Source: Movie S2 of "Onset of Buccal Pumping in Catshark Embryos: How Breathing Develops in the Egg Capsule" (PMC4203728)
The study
The authors observe live embryos of the cloudy catshark, Scyliorhinus torazame, from eggs laid in an aquarium and incubated at about 15-16 °C. They examine embryos of different sizes for behaviour, external form and the anatomy of the mouth, pharynx and gills, to learn how the embryonic respiratory system develops. Buccal pumping means rhythmic expansion and compression of the pharyngeal cavity, which drives water over the gills.

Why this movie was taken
It is part of the description of embryo behaviour. It shows one live embryo, 38.4 mm in total length, in a single colour panel of the head and gill region. No stain or fluorescent marker is described and no experimental treatment is stated. Embryos of this species carry external gill filaments, elongated gill lamellae that extend out of the gill slits. Whether the embryo was filmed after removal from its capsule, the viewing side, frame interval and scale are not stated for this movie; no clock or scale bar is visible in the frames supplied.

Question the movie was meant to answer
What movements, if any, does the head region of an embryo of this size make, and what are they like over time?

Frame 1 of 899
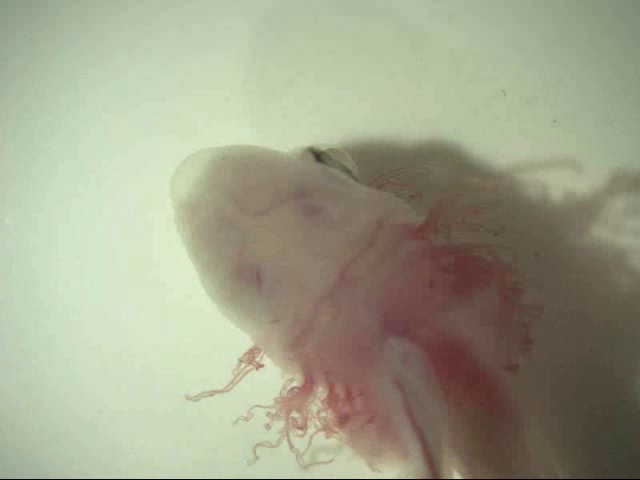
This catshark embryo, 38.4 mm long, is building a breathing apparatus while it still lives on yolk. It appears to lie with its underside toward us: two vascular pits behind the blunt snout are probably the developing nostrils, an eye with dark pigment sits at the head margin, and an oblique reddish band farther back probably marks the mouth or jaw-arch region. The skin is nearly unpigmented, so haemoglobin supplies most of the contrast and exposes the blood-rich pharynx and, probably, the heart region between the gills. The pale stalk with a vessel along it is probably the yolk stalk, which carries nutrients from the yolk sac.

Thin, looping external gill filaments already emerge on both sides and carry blood, putting a large exchange surface directly in the surrounding fluid. In older sharks, muscles of the jaws and branchial arches alternately expand and compress the pharynx, drawing water in through the mouth and pushing it out over the gills. The movie asks whether this embryo's head makes such movements, or others, and whether they are rhythmic.

For now, the gills are perfused-looking but no mouth gape is clearly resolved. One frame cannot show whether blood is flowing or the pharynx is moving.

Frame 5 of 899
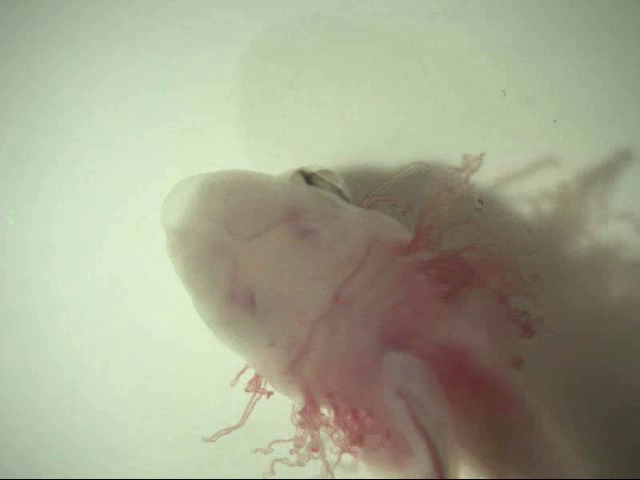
The embryo swings its whole head sideways, away from the flank with the visible eye, probably as part of a body bend and not as a breathing stroke. Snout, nostril pits, eye and mouth line shift together. The head turns only about 6 degrees, reaching its limit near frame 3 and starting to ease back by frame 5, so this looks like the end of a stroke already under way. The yolk stalk's attachment moves less than the snout. Axial muscle of the trunk is the likely motor, but passive drift or a nudge from outside cannot be ruled out from one swing.

The gill filaments behave like flexible threads in fluid: on the trailing, eye-side flank a tuft is drawn out away from the body, while those on the leading side shift and fold backward. Such sweeping probably renews the fluid around these blood-filled filaments, helping gas exchange without a pharyngeal pump.

The mouth line keeps about the same distance from the nostrils and does not open, so I see no buccal stroke here. Whether the swing repeats rhythmically is still unknown.

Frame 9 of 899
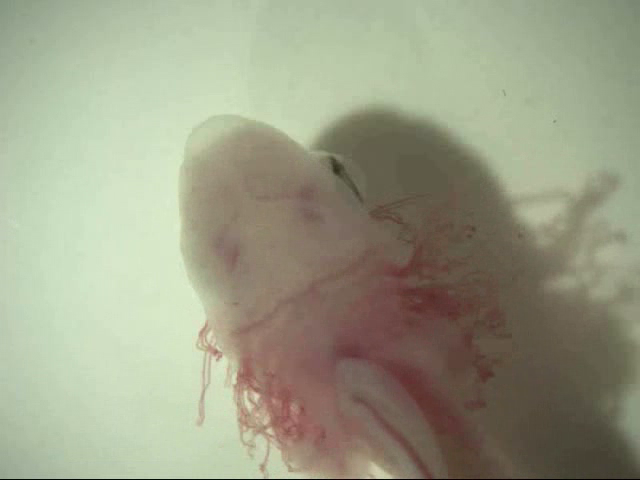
The embryo reverses and yaws its head toward the flank with the visible eye, turning the snout by about 26 degrees. The turn runs at a nearly constant 6–7 degrees per frame and has not begun to slow by the end of the interval, so the stroke is still in progress. Nostril pits and mouth line turn as one unit, while the yolk stalk's base moves toward the opposite flank. The turning point therefore lies within the head or throat, so the forebody is involved too. Contraction of trunk muscle on one flank after the other would probably produce this, though the trunk muscle itself cannot be seen.

The filaments lag passively: the tuft on the flank away from the visible eye, spread outward before, now lies back along the body, and the long tuft beside the eye has been drawn back in. Fluid is thus probably being stirred around them. The mouth stays shut and its spacing from the nostrils is nearly constant, so there is still no sign of buccal pumping.

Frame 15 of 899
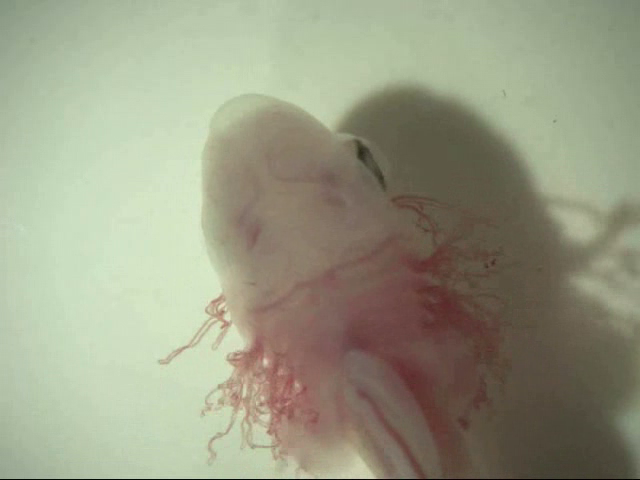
The embryo completes its turn toward the flank with the visible eye, reaches the extreme at about frames 11–13 and is just starting back. The snout rotates about 7 degrees further, holds for a few frames and has returned by 3 or 4 degrees at the end. This is the tail of one smooth stroke and its turning point, with no separate burst of movement. The throat, which had been carried toward the opposite flank, also begins to move back toward the eye side. Trunk muscle of one flank is probably giving way to the other, though neither is seen contracting.

The gill filaments on the flank away from the eye, which lay back along the body, swing outward once their bases reverse and that flank becomes the trailing one. This is the drag expected of limp, blood-filled threads, and it probably exposes them to fresh fluid.

Nostril spacing and the nostril-to-mouth distance hold steady and the mouth line stays closed, so a pharyngeal pumping stroke is still not evident.

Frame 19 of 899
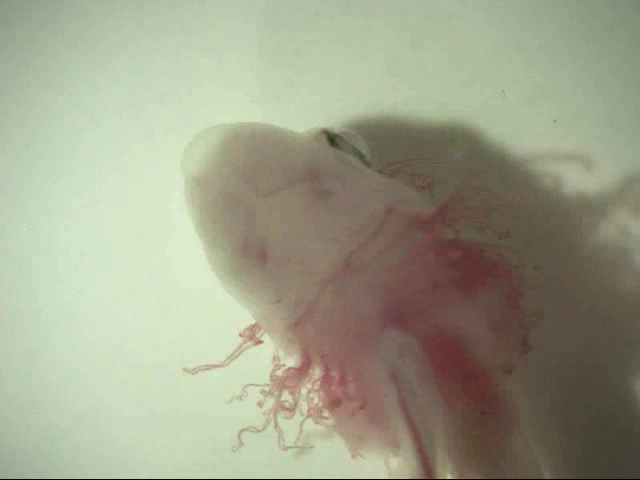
The embryo now carries through the return turn: the snout swings about 22 degrees away from the flank with the visible eye at a nearly steady 5–6 degrees per frame. The yolk stalk's base moves the opposite way, so the pivot again lies in the head or throat and the forebody bends with it. The head has now turned away from the eye, toward it and away again, which supports alternating trunk-muscle contraction. Elastic recoil as muscle relaxes could also contribute, and little more than one cycle does not establish a rhythm.

The gill filaments lag behind their bases. A long filament on the flank away from the eye points farther outward and forward relative to the body, while the eye-side fan is folded closer against the gills as that flank advances through the fluid. A back-and-forth bend would thus probably stir fluid around both sets in turn.

The mouth stays closed and its distance from the nostrils is unchanged, so the pharynx still shows no pumping stroke.

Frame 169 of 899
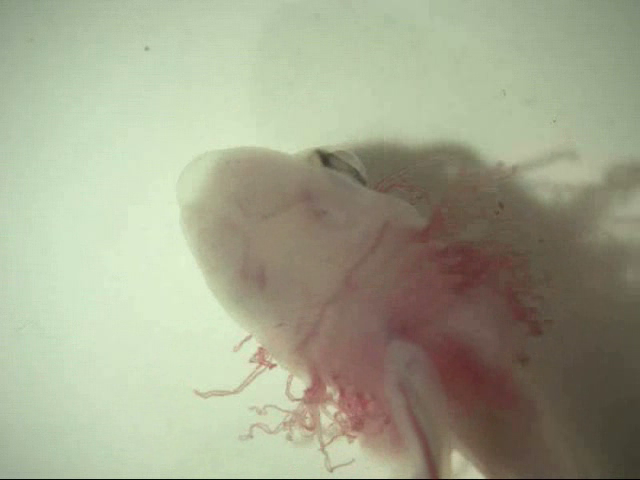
The embryo's head swing is a sustained rhythm. Over the latest cycle it turns about 30 degrees toward the flank with the visible eye, then returns to almost its starting pose about 18 frames later, close to the timing of the first cycle. This settles the earlier doubt about rhythm and makes drift or a single nudge unlikely. Period in seconds is unknown because the frame interval is not stated.

Spinal circuits probably drive the trunk muscles of the two flanks in alternation. In dogfish embryos, similar bending is known to begin in the muscle itself before nerves take control, and this movie cannot separate the two.

The filaments keep sweeping and spreading with each reversal and still look blood-filled, so the stirring of fluid around them is probably continuous. The mouth line stays closed and turns with the nostrils throughout, so I see body bending but still no independent pharyngeal stroke. Otherwise the head and gills look unchanged.

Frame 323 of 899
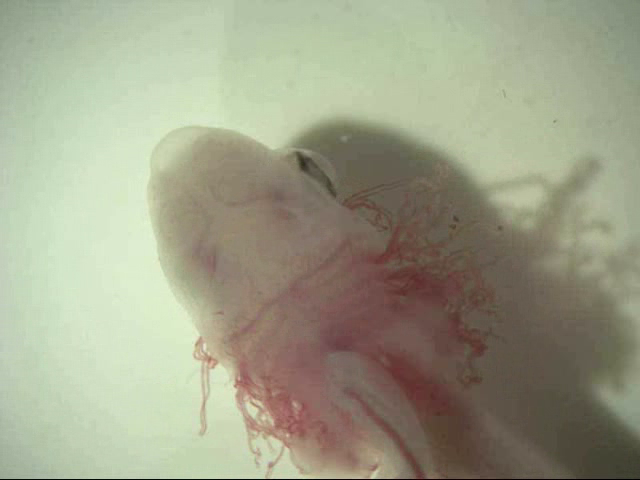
The embryo is still beating its head from side to side, with no sign of fatigue or a new motor pattern. Cycles over this stretch average about 19 frames and the latest spans roughly 36 degrees, ending in the widest turn away from the visible eye so far, near frame 319. Whatever sets the rhythm is stable, probably a spinal or muscle-based oscillator in the trunk.

The stroke is close to a smooth, symmetrical oscillation: the turns toward and away from the eye take about equal time and reach similar peak speeds, slowing only around each reversal. Equal speed both ways makes recoil alone a less likely explanation for the return and fits alternating contraction of the two flanks, though muscle activity is not seen directly.

The external gill filaments spread on whichever flank is trailing. As the throat moves away from the eye side, the eye-side fan opens and the opposite tuft folds back, so each set is probably exposed to fresh fluid in turn. They still look blood-filled.

The mouth line stays closed, with no independent jaw or pharyngeal stroke apparent.

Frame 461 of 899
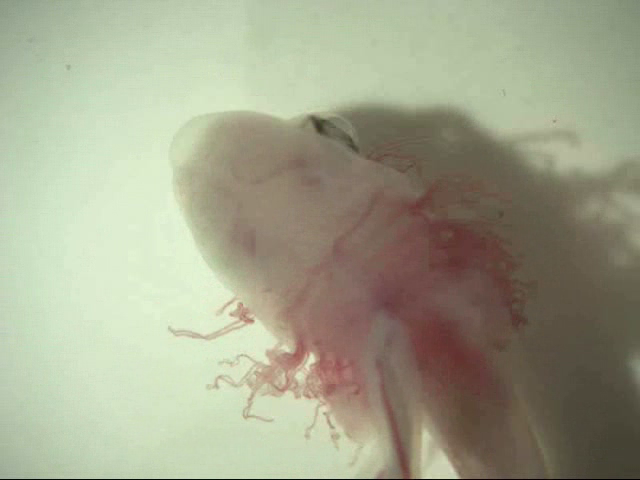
The heart is beating while the body swims on the spot. The dark purplish patch just ahead of the yolk stalk lightens and darkens about once every 14 frames, faster than the body's bend of about 18, so the patch is very probably the heart seen through thin skin and it keeps its own pacemaker. Its output probably fills the external gill filaments, although flow in them is not resolved.

The bending rhythm continues at about 18 frames per cycle, with swings of about 35–38 degrees in the latest cycle. Near frame 363 one larger turn, of about 41 degrees, carries the head far toward the eye side, and the next return is smaller. Over the interval the whole head also drifts forward by a small fraction of its length, so the strokes may give some thrust.

The front of the trunk is now probably visible beside the yolk stalk. It also swings, by some tens of degrees, and is out of step with the head. This fits a bend passing along the body, with flank muscle as the motor, over rigid rocking of the whole animal.

As the head starts back from the eye side, filaments on the opposite flank swing outward, lagging their bases. The closed mouth line turns with the nostrils, with no separate pharyngeal stroke evident.

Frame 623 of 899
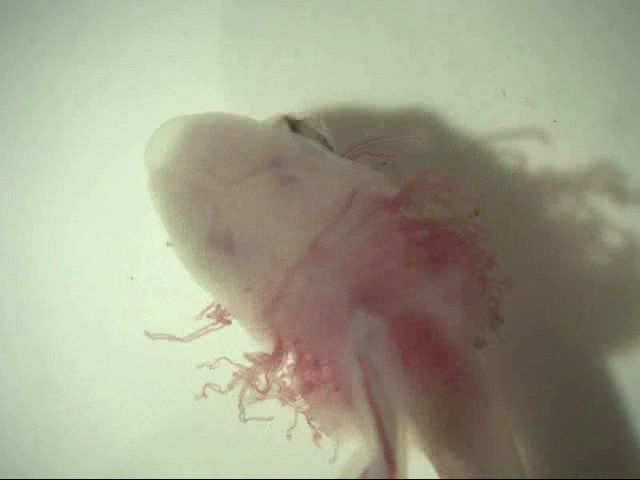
The embryo is still bending its forebody rhythmically, with no change of motor programme. The snout reaches its limit away from the visible eye, turns about 37 degrees toward the eye side and then returns at a similar speed. One cycle here takes nearer 16 frames than 18, but its neighbours are longer, so this is ordinary variation and not an acceleration.

The yolk stalk probably acts as a flexible tether. It bows as its base is carried away from the eye side, then straightens on the return, and its vessel stays blood-filled throughout, so bending does not obviously pinch it shut, although flow itself is not resolved.

As the head turns toward the eye, the eye-side gill filaments stream out while the opposite set lies back; on the return the opposite set spreads. They keep their length and blood-filled look, so stirring probably continues. With the mouth line still closed and turning with the nostrils, body bending remains the only clear movement of the head and no separate buccal stroke is evident.

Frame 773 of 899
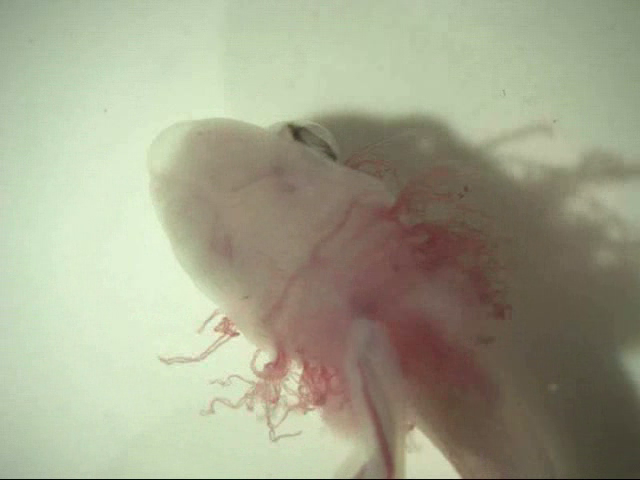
The embryo has not changed its behaviour: its forebody still bends from flank to flank, in the latest cycle by about 40 degrees toward the visible eye and about 33 degrees back. Matching poses again recur after about 18 frames, so the shorter interval in the last note was not a lasting acceleration. An oscillator this steady suggests that the trunk muscle is not tiring and that oxygen and yolk fuel are probably meeting demand.

The snout turns toward the visible eye, reverses, swings back and slows as it nears the opposite limit, as in any smooth oscillation. Filaments on the flank away from the eye fold back during the turn toward the eye and flare outward after the reversal, while the eye-side fan spreads and then closes on the return. Their length and blood-filled look persist, so they have withstood the repeated sweeping without obvious loss.

In small-spotted catshark embryos, rhythmic body undulation is known to exchange water in the egg capsule once its slits open [PMC8210470]. Here bending probably does the ventilating, since the mouth line stays closed and turns with the nostrils. A small pharyngeal stroke hidden by the bending cannot be excluded.

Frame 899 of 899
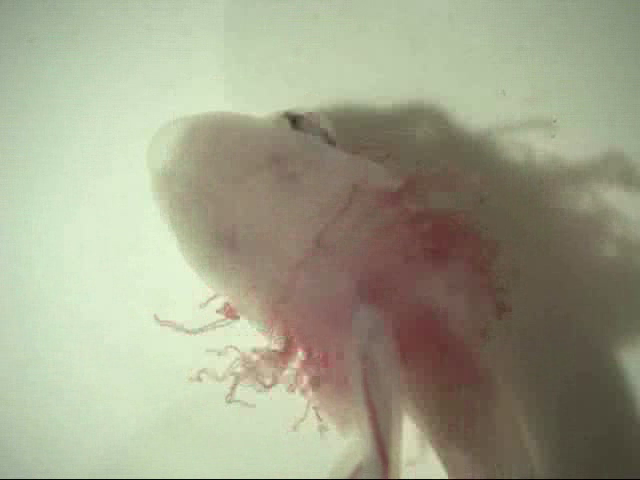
The embryo ends the movie as it began, bending its forebody from flank to flank with no switch to a breathing rhythm. The last cycle again takes about 18 frames: the snout turns about 42 degrees toward the visible eye over some eight frames, reverses near frames 891–893 and swings almost as far back by the end. This closing swing is among the largest, so the strokes are not weakening. Persistence from the first cycle to the last favours a self-sustaining trunk oscillator, probably spinal or muscle-based, over a brief startle response.

The filaments opposite the eye fold back on the turn toward the eye and spread on the return, while the eye-side fan opens around the first reversal and closes on the way back. Both sets probably meet renewed fluid once per cycle.

The mouth line looks fainter in the final frame because of image blockiness, so it need not mean less blood or a jaw movement. At this size the clear head movement is whole-body bending; buccal pumping is not visible, though a very small stroke cannot be excluded.

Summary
This 38.4 mm catshark embryo lives on yolk and exposes blood-filled external gill filaments directly to the surrounding fluid. Its clear activity is rhythmic bending of the forebody. A turn is already under way at the start, reverses near frame 3 and again near frames 11–13. There are about 49 turns toward the visible eye through frame 899, one every 18.3 frames on average (range 16–20). The frame interval is unknown, so the rate cannot be given in seconds.

The head swings through about 33 degrees on average (range 23–42) as one piece. The motion is nearly symmetrical: turns each way take about nine frames and neither extreme is held longer. Successive points from snout to throat move progressively later, as expected if a bend passes backward along the body. The trunk flanks probably alternate in contraction, driven by spinal circuits or by the muscle itself. The filaments trail limply, folding on the advancing flank and spreading on the trailing one, which probably renews the fluid around them. From about frame 300 to 600 the head drifts gradually forward, yet the rhythm continues.

The heart also beats: the purplish patch ahead of the yolk stalk pulses about once every 13.8 frames, some 65 times in the movie. No separate jaw or pharyngeal stroke appears, and blood flow is not resolved.

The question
The movie answers the question clearly for large head movements and well, though not completely, for small ones. The head makes sustained side-to-side swings as part of forebody bending, from the first frames to the last. Buccal pumping is not visible: with the head's rotation removed, the line taken as the mouth margin stays closed and shows no rhythm of its own, only a slight shift at its eye-side end in time with the bending. In the same study's movie of a 58.6 mm embryo, the mouth margin moves rhythmically over a clear distance. A stroke much weaker than that one, or one locked to the bending, could still be hidden, and image blockiness limits the view at frame 899. Identifying the line as the mouth is also uncertain. One embryo cannot establish when pumping begins; later work on this species places it after pre-hatching, presumably at stage 31 or 32 [PMC11291541].

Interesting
First, cycle timing stays steady while excursion varies more from cycle to cycle: the period varies by about 6%, part of it sampling error, and the swing by about 13%. The unusually large turn near frame 363 and the forward drift do not reset the rhythm. Timing and stroke strength may be controlled separately. I am moderately sure. Trunk muscle recordings before and after neuromuscular block would test this and separate nerve from muscle pacing.

Second, a small filament tuft stands ahead of the main gill cluster on the flank opposite the visible eye, and fine filaments emerge just behind the eye. They are probably spiracular: embryos of the related Scyliorhinus stellaris carry one pair of shorter filament groups in the developing spiracles and five longer pairs behind [PMC6219803]. Confidence is moderate, since the openings are not resolved here. Side views or sections would show their origin.

Third, heart and trunk keep separate time. The heart beats about four times for every three bends, but their relative phase drifts through the movie, so I find no evidence of coupling. Two neighbouring spots in the heart patch change brightness out of step, perhaps two chambers contracting in turn. The beat is fairly certain, the chambers are a guess. Higher-magnification filming of a still embryo would identify them and show whether heart rate follows swimming effort.

